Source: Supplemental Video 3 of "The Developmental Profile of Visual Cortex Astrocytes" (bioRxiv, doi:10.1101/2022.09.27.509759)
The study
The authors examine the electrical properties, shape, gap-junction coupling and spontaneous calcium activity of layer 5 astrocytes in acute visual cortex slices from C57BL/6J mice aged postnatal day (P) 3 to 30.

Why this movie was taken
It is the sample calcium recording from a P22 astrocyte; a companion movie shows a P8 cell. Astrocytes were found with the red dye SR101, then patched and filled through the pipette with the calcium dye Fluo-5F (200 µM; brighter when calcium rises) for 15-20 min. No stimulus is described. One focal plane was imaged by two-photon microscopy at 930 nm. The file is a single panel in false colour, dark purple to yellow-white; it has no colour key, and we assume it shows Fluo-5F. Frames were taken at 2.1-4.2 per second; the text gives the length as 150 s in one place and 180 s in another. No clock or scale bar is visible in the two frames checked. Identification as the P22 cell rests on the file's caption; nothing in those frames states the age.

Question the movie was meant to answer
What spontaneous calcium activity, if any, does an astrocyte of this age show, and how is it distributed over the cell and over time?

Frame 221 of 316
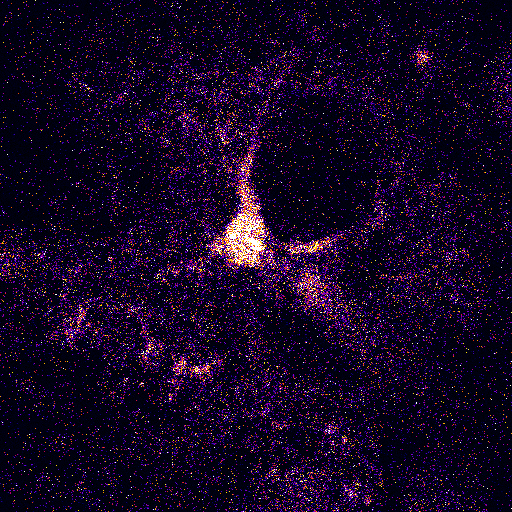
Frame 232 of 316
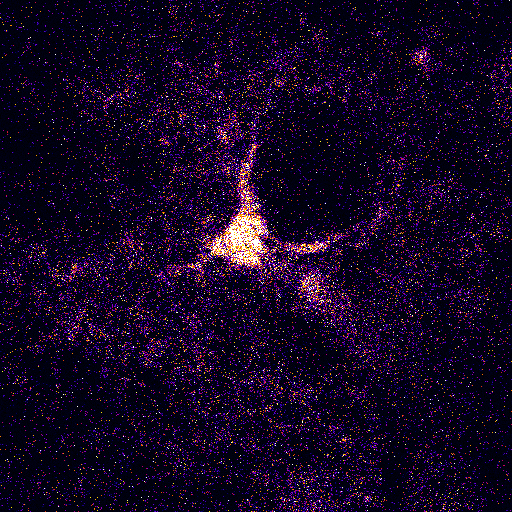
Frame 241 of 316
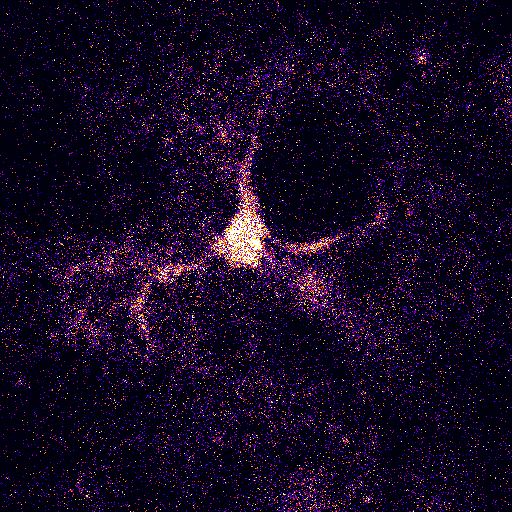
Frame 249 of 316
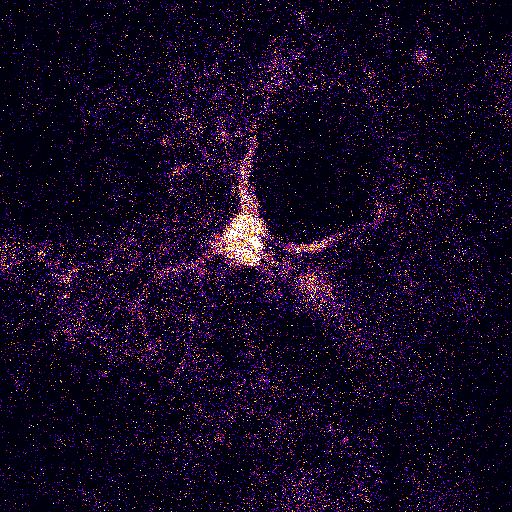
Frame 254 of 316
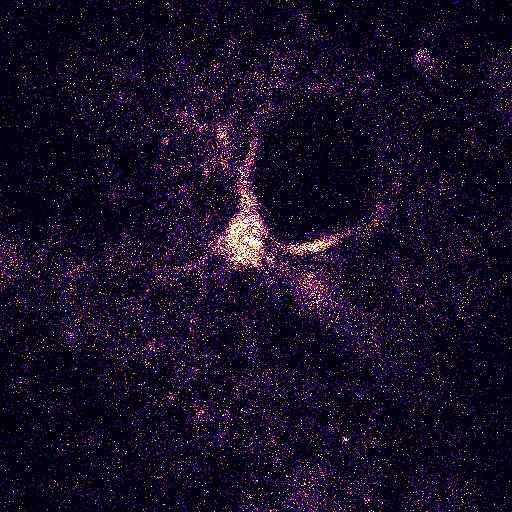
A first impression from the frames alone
Somatic rise starts at one edge and comes before the largest branch event. Frames: the left margin of the soma brightens where the left-hand branch leaves (frame 232), and the rest of the soma lifts slightly about 1-1.5 s later. The left-hand branch and its descending process become a continuous bright line only at frames 241-244, some 4-5 s after the soma began to rise. Known: somatic rises are often pictured as the end point of activity converging from processes. Inference: here the branch base or soma edge may hold its own release site, and calcium or IP3 there may have primed the left arbor. This is one event, and the soma is close to the top of the display range, so its size is uncertain.

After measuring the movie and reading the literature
Astrocyte calcium puff starts at soma edge
Once in this movie of a single mouse astrocyte, calcium rose at the left edge of the cell body, where a branch leaves, and reached the rest of the cell body about one to two seconds later; a larger left-branch event about six seconds after the edge rise ran inward along the branch, so it was not a visible spread of the first.

This is one somatic event in one cell, so nothing here can test whether soma rises lead to branch events, and a single focal plane cannot exclude a feeding process above or below.

What the reader described is in the pixels. At frames 227-232 a spot about 20 px (3 um) wide brightens where the left branch leaves the soma. It is the only such rise around the soma in 150 s. The soma interior follows 2.8 frames later and its far side 4.7 frames later, about 1.3 and 2.2 s. The lag holds without colour-map inversion, and the edge is falling while the soma still rises, so it is not glare. About half the soma pixels are at ceiling, so its size is not measured. Drift, pipette and debris traces are quiet.

"Starts at one edge" needs narrowing. The first part of the branch rises with the edge within about one frame, and a weak spot further out on the branch lights up about two frames earlier, with a dark stretch between. A local release site and a hidden feeder both remain open.

The suggestion that the soma edge primed the left arbor is not supported. Along the inner limb the branch event runs from the bend (239.4-239.7) back to the soma end (242.2), and the event near 148 runs the same way: 2 of 2 inward. Two of three branch events had no puff before them. In the P8 movie the one global event also reaches processes before soma. Against this reading: across the whole arbor the 241 event is not simply inward, because the outermost parts fire late too; the soma was still raised when the arbor fired; the soma lift after the 149 event is weak; and a main-branch peak follows only 7% of frames at this lag, though a peak in some region follows 34%. A hidden IP3 effect is untested.

The source paper plots the order without comment: in Fig. 5A the soma ROI bumps at about 113 s and left ROIs 6-10 peak near 117 s. No ROI covers the edge, and no statement on onset order was found. The nearest known work reports arbor before soma, then outward surge (PMC11649242), and mainly inward propagation with exceptions (PMC11089000). What is left as new is a single sub-somatic onset.

Verdict: real, correctly timed, seen once; the causal link is probably wrong. Volumetric recordings of many soma events would decide.

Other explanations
1. Soma-edge calcium or IP3 primes the left arbor (first reader). For: order, same side, and this is the largest of the 3 branch events. Against: inward front in 2 of 2 events, and 2 of 3 branch events without a puff. Base rate: 34% of frames are followed 8-18 frames later by a peak in one of 9 regions; only 7% by a main-branch peak, so the pairing is somewhat unusual and coincidence is not proven. About 12%.
2. A process feeds the soma edge (concerns the puff's source, compatible with the best explanation). For: branch spot two frames earlier, simultaneous rise of the branch base, puff partly outside the soma outline, lower-left arbor flare at 220-225. Against: dark stretch x172-190. Cannot be resolved in one plane; about 50%.
3. Spill-over or saturation makes the soma delay. Against: different time courses, same order with low thresholds, lag at 34-50 px. About 5%.
4. Drift, focus or pipette disturbance. Against: checks. About 3%.
5. A shared slow driver of both. Untested; about 10%.

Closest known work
Nearest: PMC11649242 (passages read): cortical astrocytes in vivo; arbor domains precede soma, then calcium surges outward. Same: soma rise followed by wider arbor activity. Differs: sensory-evoked, about 23% of domains active before the soma, and outward spread after it, whereas here the following branch event runs inward along the limb.
PMC11089000 (passages read): distal-to-soma propagation dominates in hippocampus; a few somata show no positive delay and there is local activity unrelated to propagation. It already allows exceptions like this one.
PMC2424136, PMC6284150 (model), PMC387267, PMC9548438, PMC7758506: passages read; somatic or compartment signals, no initiation at one soma edge. PMC7957061: opened, no mention of soma.
Left as new: only the sub-somatic onset, one event. Search covered openly licensed papers only.

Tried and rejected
Outward wave from soma edge to branch: rejected. Drift or focus: rejected. Saturation or colour-map inversion as the cause of the lag: rejected. Whole-box sigmoid onsets: inconclusive, replaced by distance bands with noise resampling. Whole-arbor distance correlation for the 241 event: did not show inward order (rho +0.29); the inner-limb path did. Shuffle test of soma-to-branch coupling: not possible with one soma event.

